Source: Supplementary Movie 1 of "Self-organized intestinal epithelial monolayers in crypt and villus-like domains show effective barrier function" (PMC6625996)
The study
The authors break up mouse small-intestinal organoids into crypt pieces or single cells, seed them on hard plastic coated with a thin film of Matrigel, and examine how the cells grow, which cell types are present and where they lie. The organoids come from Lgr5-EGFP-IRES-creERT2 mice, whose Lgr5+ stem cells express GFP.

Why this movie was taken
It accompanies the description of cells at the borders of the monolayers, alongside staining of fixed samples. It is a single greyscale transmitted-light view of a living culture near the epithelial border; no fluorescence colour is visible. The Methods describe time-lapse in general as phase contrast plus EGFP, 10x, one image every 5 min for up to 96 h, at 37 °C and 5% CO2. The file has six frames with no printed clock or scale bar, so their actual spacing and the scale are unknown. Whether this culture began from crypt pieces or single cells is not stated.

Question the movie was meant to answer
What happens over time to individual cells near the border of the monolayer?

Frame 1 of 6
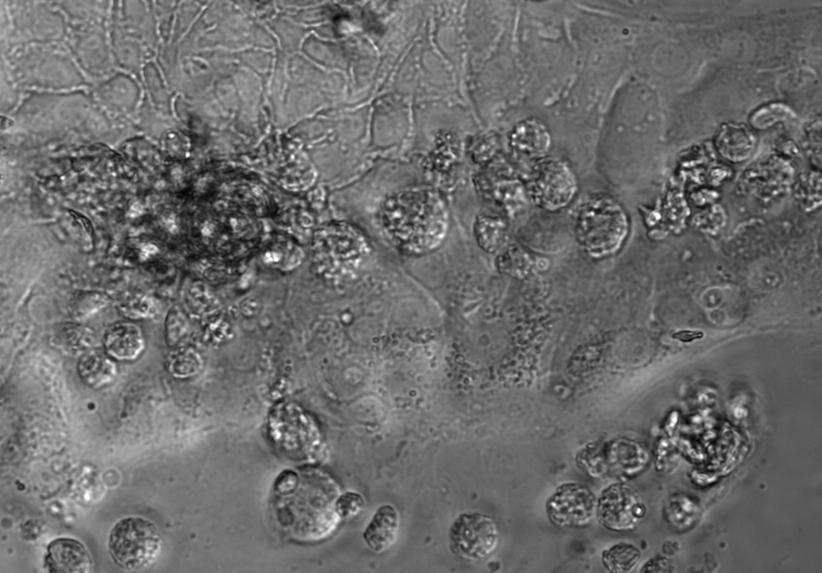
The epithelium here has left its three-dimensional organoid form and spread as a sheet on Matrigel-coated plastic. In the intact intestine, Lgr5+ stem cells in the crypt base produce progeny that divide, differentiate and move up the villus, and old cells are extruded at the tip while their neighbours close the gap. A flat culture has no villus tip, so its border is one place where that journey might end. The movie asks whether individual border cells stay, advance, divide or are lost.

In this frame the cells deeper in the sheet are joined in a continuous network of contacts, visible as branching ridges. Toward the free substrate, cells are very flat and broad, some with granules gathered in the cell body, and the sheet ends in a thin, curved margin. Rounded, granular cells lie on this zone, alone and around a dense, dark clump that is probably piled-up cells and debris. Others sit beyond the margin, including a swollen cell with smaller bodies against it. Rounding and blebbing suggest detachment or death, so shedding may already be under way, but mitotic cells also round up, and one frame cannot separate these. Without fluorescence, stem cells cannot be identified.

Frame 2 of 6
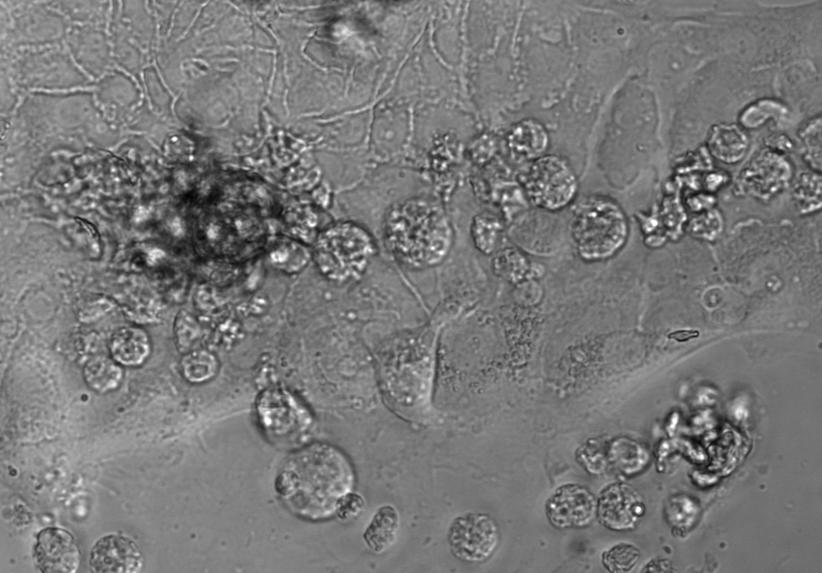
One flat cell near the border is now contracting. In the previous frame this part of the sheet was thin, with scattered granules and faint outlines. Now a cell stands out there as a compact, wedge-shaped body with sharp edges, and a thin strand runs from its upper end back toward the rounded cells. The cell has probably gained height as actomyosin tension pulled it inward and its attachments gave way. The strand follows a line that already crossed the flat sheet in frame 1, so it is more likely an existing cell contact or fold, now anchoring the cell, than a retraction fibre newly drawn out. This could be the start of detachment, but a migrating cell or one entering mitosis could also contract. Its neighbours remain spread, with no open gap.

Most cells that were already rounded keep their shape, and none has visibly split into daughters, which weakens mitosis as the general explanation. Beyond the margin, the swollen cell keeps its diameter, so no failure of volume control shows in this interval; it and the granular cell resting on it have shifted together toward the sheet, as weakly attached cells would. Another free rounded cell has drifted along the bare substrate, while others there stay fixed. The margin itself has not clearly advanced.

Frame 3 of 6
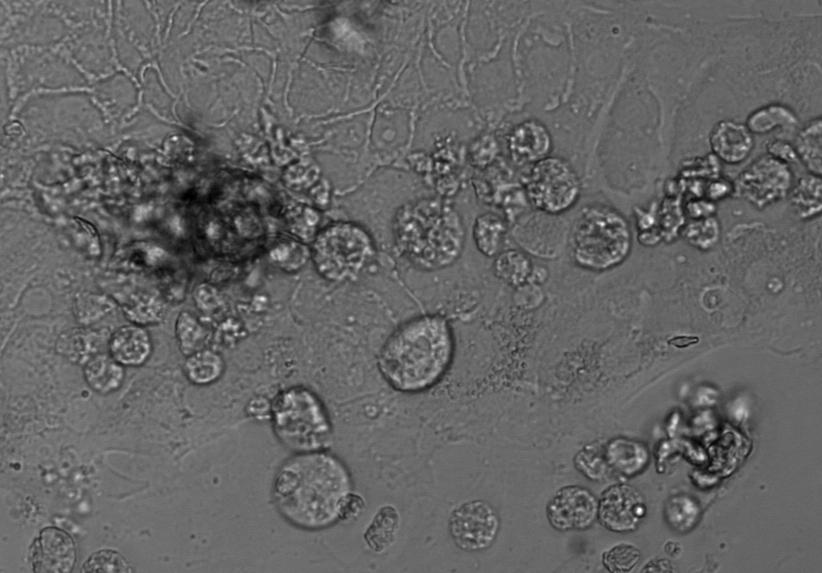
The contracting border cell has now rounded up, going from a wedge to a smooth, egg-shaped body with a sharp, dark rim. Its outline covers roughly a fifth less area than the wedge did, probably because cortical actomyosin tension rose as its adhesions to Matrigel and neighbours were released. Thin strands still tether its upper end, so it is loosened but not free. Mitotic cells also round up and keep retraction fibres, and non-dividing cells that lose part of their adhesion round by the same contractile route (PMC10165398). No aligned chromosomes or cleavage furrow is visible, so shape alone cannot choose between shedding and division.

The surrounding flat cells leave no obvious bare hole where it contracted, which suggests they stay spread or extend beneath it. In MDCK kidney epithelial sheets, neighbours push basal lamellipodia under a dying cell and help seal the site (PMC7810754), but this view cannot show that directly.

Farther along the margin, the granular cell that was already oval and dark-rimmed stays elongated against the swollen cell, and the small bodies attached to it now sit at its side, possibly blebs or fragments. The swollen cell keeps its size. Near them, the sheet's edge carries fine, faint projections onto free substrate, so some border cells may still be spreading while others round up.

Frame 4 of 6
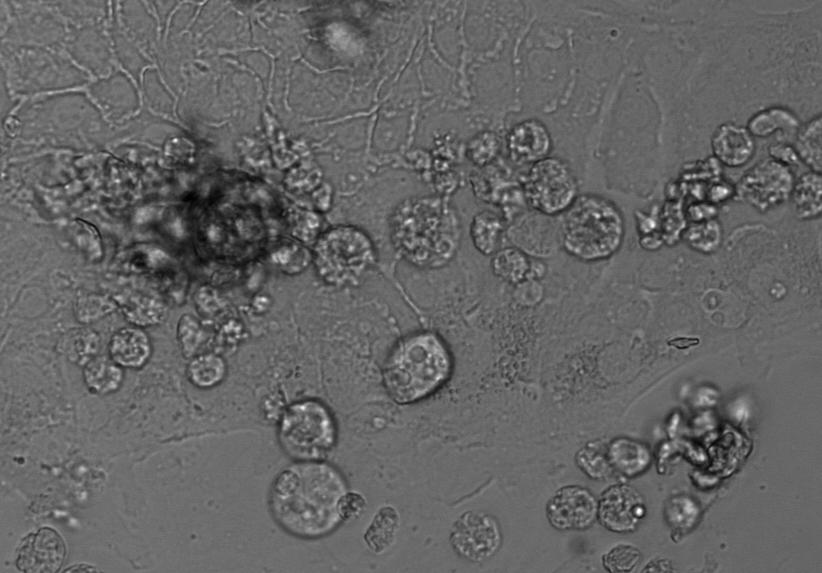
The contracting border cell is now changing inside while it stays anchored. Two round, clear-edged compartments stand out in its cytoplasm; the upper one was already faintly visible in frame 3 and is now sharper and slightly larger. They are probably vacuoles, as form when membrane traffic or ion and water balance fails in a stressed or dying cell. Each is less than half as wide as the round bodies that are probably nuclei in neighbouring flat cells, so a pair of daughter nuclei is unlikely. No cleavage furrow is visible.

The cell's outline has shrunk by about a tenth and become more angular, with corners where strands probably still pull on it. It has moved slightly toward the margin, away from the rounded cells, and the strand between them is straighter and longer, as expected of a tether under tension. The flat cells around it still leave no visible gap.

The granular cell at the margin has gone from oval to nearly circular. It was already rounded up and dark-rimmed at the start, so it is completing its rounding and probably losing its last attachments, not leaving a spread state. The swollen cell beside it holds its size. Most other rounded cells remain in place, so loosened cells can linger on the sheet.

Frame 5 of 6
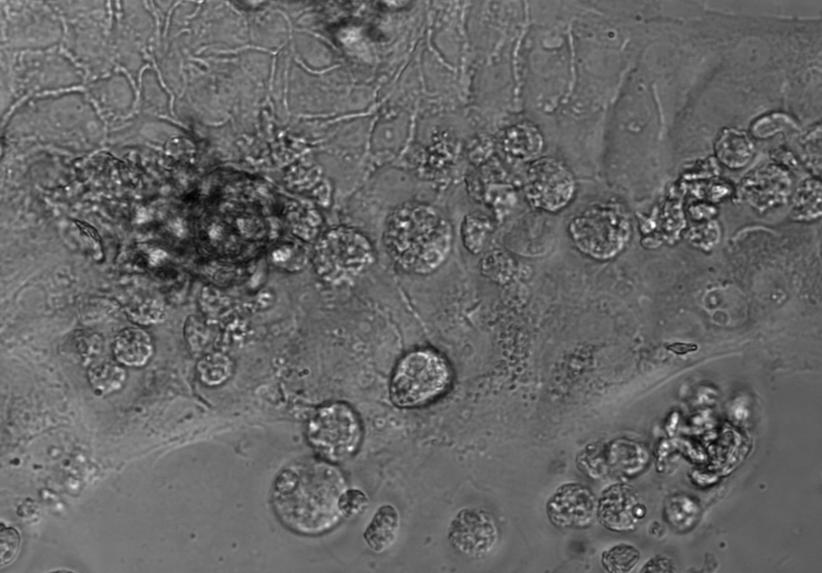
The contracting border cell is still condensing but has not let go. Its outline has lost about a quarter of its area since the previous frame, the largest drop so far for the rounded cell, and it is more nearly circular, with a dark rim. Its interior looks coarser and more granular, yet the upper clear compartment remains in the same place, fainter than before, so the probable vacuoles have not simply emptied; a change of focus may explain part of the new texture. The cell again sits a little farther toward the margin, away from the rounded cells. It keeps its strand, though the far end no longer clearly reaches a rounded cell. Progressive shrinkage without a furrow favours a loosening, possibly dying cell over mitosis, in which cells usually take up water and swell as they round (PMC10165398), although a taller cell would also look smaller from above.

The second rounded cell, at the margin, has slid along it by about half its own diameter while the swollen cell beneath it stayed put. The small bodies once attached to it are left behind at its old position, so it has probably broken its attachment there, although active movement or drag by the sheet could also displace it.

The flat cells persist beneath both cells. Their margin is a clear concave arc with fine ridges parallel to it, possibly tensed actin bundles or membrane folds. The margin shows little net advance.

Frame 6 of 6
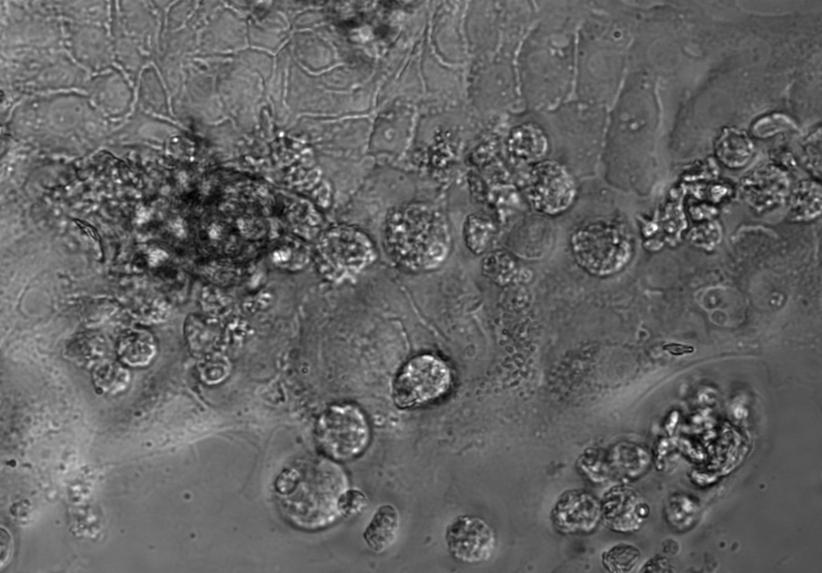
The contracting border cell ends the movie condensed, undivided and still tethered. It has shrunk a little further, so that its outline now covers a bit over half the area it had when first rounded in frame 3, but its movement toward the margin has nearly stopped. The pointed corner facing the margin persists and holds a small clear compartment, probably a vacuole or bleb at a remaining attachment; the larger upper compartment is no longer distinct. The cell has gone from flat to wedge to a shrinking oval without splitting, so failed adhesion, possibly with death, fits better than mitosis. Because the spacing of the frames is unknown, a slow or stalled division cannot be ruled out. Its final release is not seen.

The second rounded cell has shifted a little farther along the margin, away from the clump, and remains round, so it too is loosened rather than lost. The broad flat cells stay spread around both, with no visible gap, and the contact network deeper in the sheet is intact.

Farther along the margin, small granular bodies have moved outward, perhaps carried by a spreading flat cell, while the edge there is remodelled with little net advance. The border therefore loosens individual cells while the sheet holds together. Without a death marker, apoptosis remains a guess.

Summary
In the intestine, new cells from the crypt move to the villus tip, where old ones are shed while neighbours keep the barrier closed. This flat culture has no tip, and its border holds broad, thin cells among many already rounded ones. Times can be given only as frame numbers, because the real spacing is unknown. In frame 1 the sheet near the margin was flat. By frame 2 one flat cell had contracted into a wedge, probably through actomyosin tension and weakening adhesion. It rounded in frame 3, showed clear compartments most sharply in frame 4, and kept shrinking, so that by frame 6 its outline covered a little over half its frame 3 area, still tethered by a strand. A second cell, at the margin, was already compact and oval in frame 1, became nearly circular in frame 4, and slid about half its diameter along the margin in frame 5, leaving attached fragments behind. Neither visibly divided or floated away. Flat cells around them stayed spread without a visible gap, the deeper contact network held, and the margin made little net advance.

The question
The movie answers partly. One border cell is seen to lose its spread shape, contract, round up, shrink and loosen, while the sheet around it stays continuous. Frames 1 and 2 show the change from flat to wedge, frame 3 the rounding, and frames 4 to 6 the shrinkage and remaining tether. The second cell shows later rounding and displacement, but its change from a spread state is not in the movie. Steady shrinkage without a furrow favours shedding, possibly with death, over mitosis; the unknown frame spacing limits this, since six closely spaced frames could fall within one division. Final release is not seen, so detachment is incomplete here. Without a death marker or GFP, the movie cannot show whether the cells are apoptotic, or whether they are differentiated or stem cells.

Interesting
First, the contracting cell held round clear compartments, one faintly visible in frame 3, sharp in frame 4, still present in frame 5 and lost in frame 6. They are smaller than the likely nuclei of neighbouring flat cells, so they may be vacuoles from failing membrane traffic or ion balance. Confidence is moderate to low, because focus also changed. Dyes for DNA, lysosomes and caspase activity, imaged every few minutes, would separate these.

Second, the strand follows a line already present in the flat sheet in frame 1 and outlasts the rounding, so it is probably an old cell contact or fold that delays release. I am confident of the persistence but not the cause. E-cadherin and actin reporters, strand cutting by laser and gentle flow could test it.

Third, rounded cells line the border throughout, but only one was seen to come from the flat sheet. In the paper's second movie, loose rounded cells lie on bare plastic early on and rounded cells line the spreading border for hours, so some here may be leftovers from seeding gathered at the border instead of shed cells. Confidence is moderate. Labelling the sheet before rounding begins, or washing away loose cells and counting new ones, would decide.

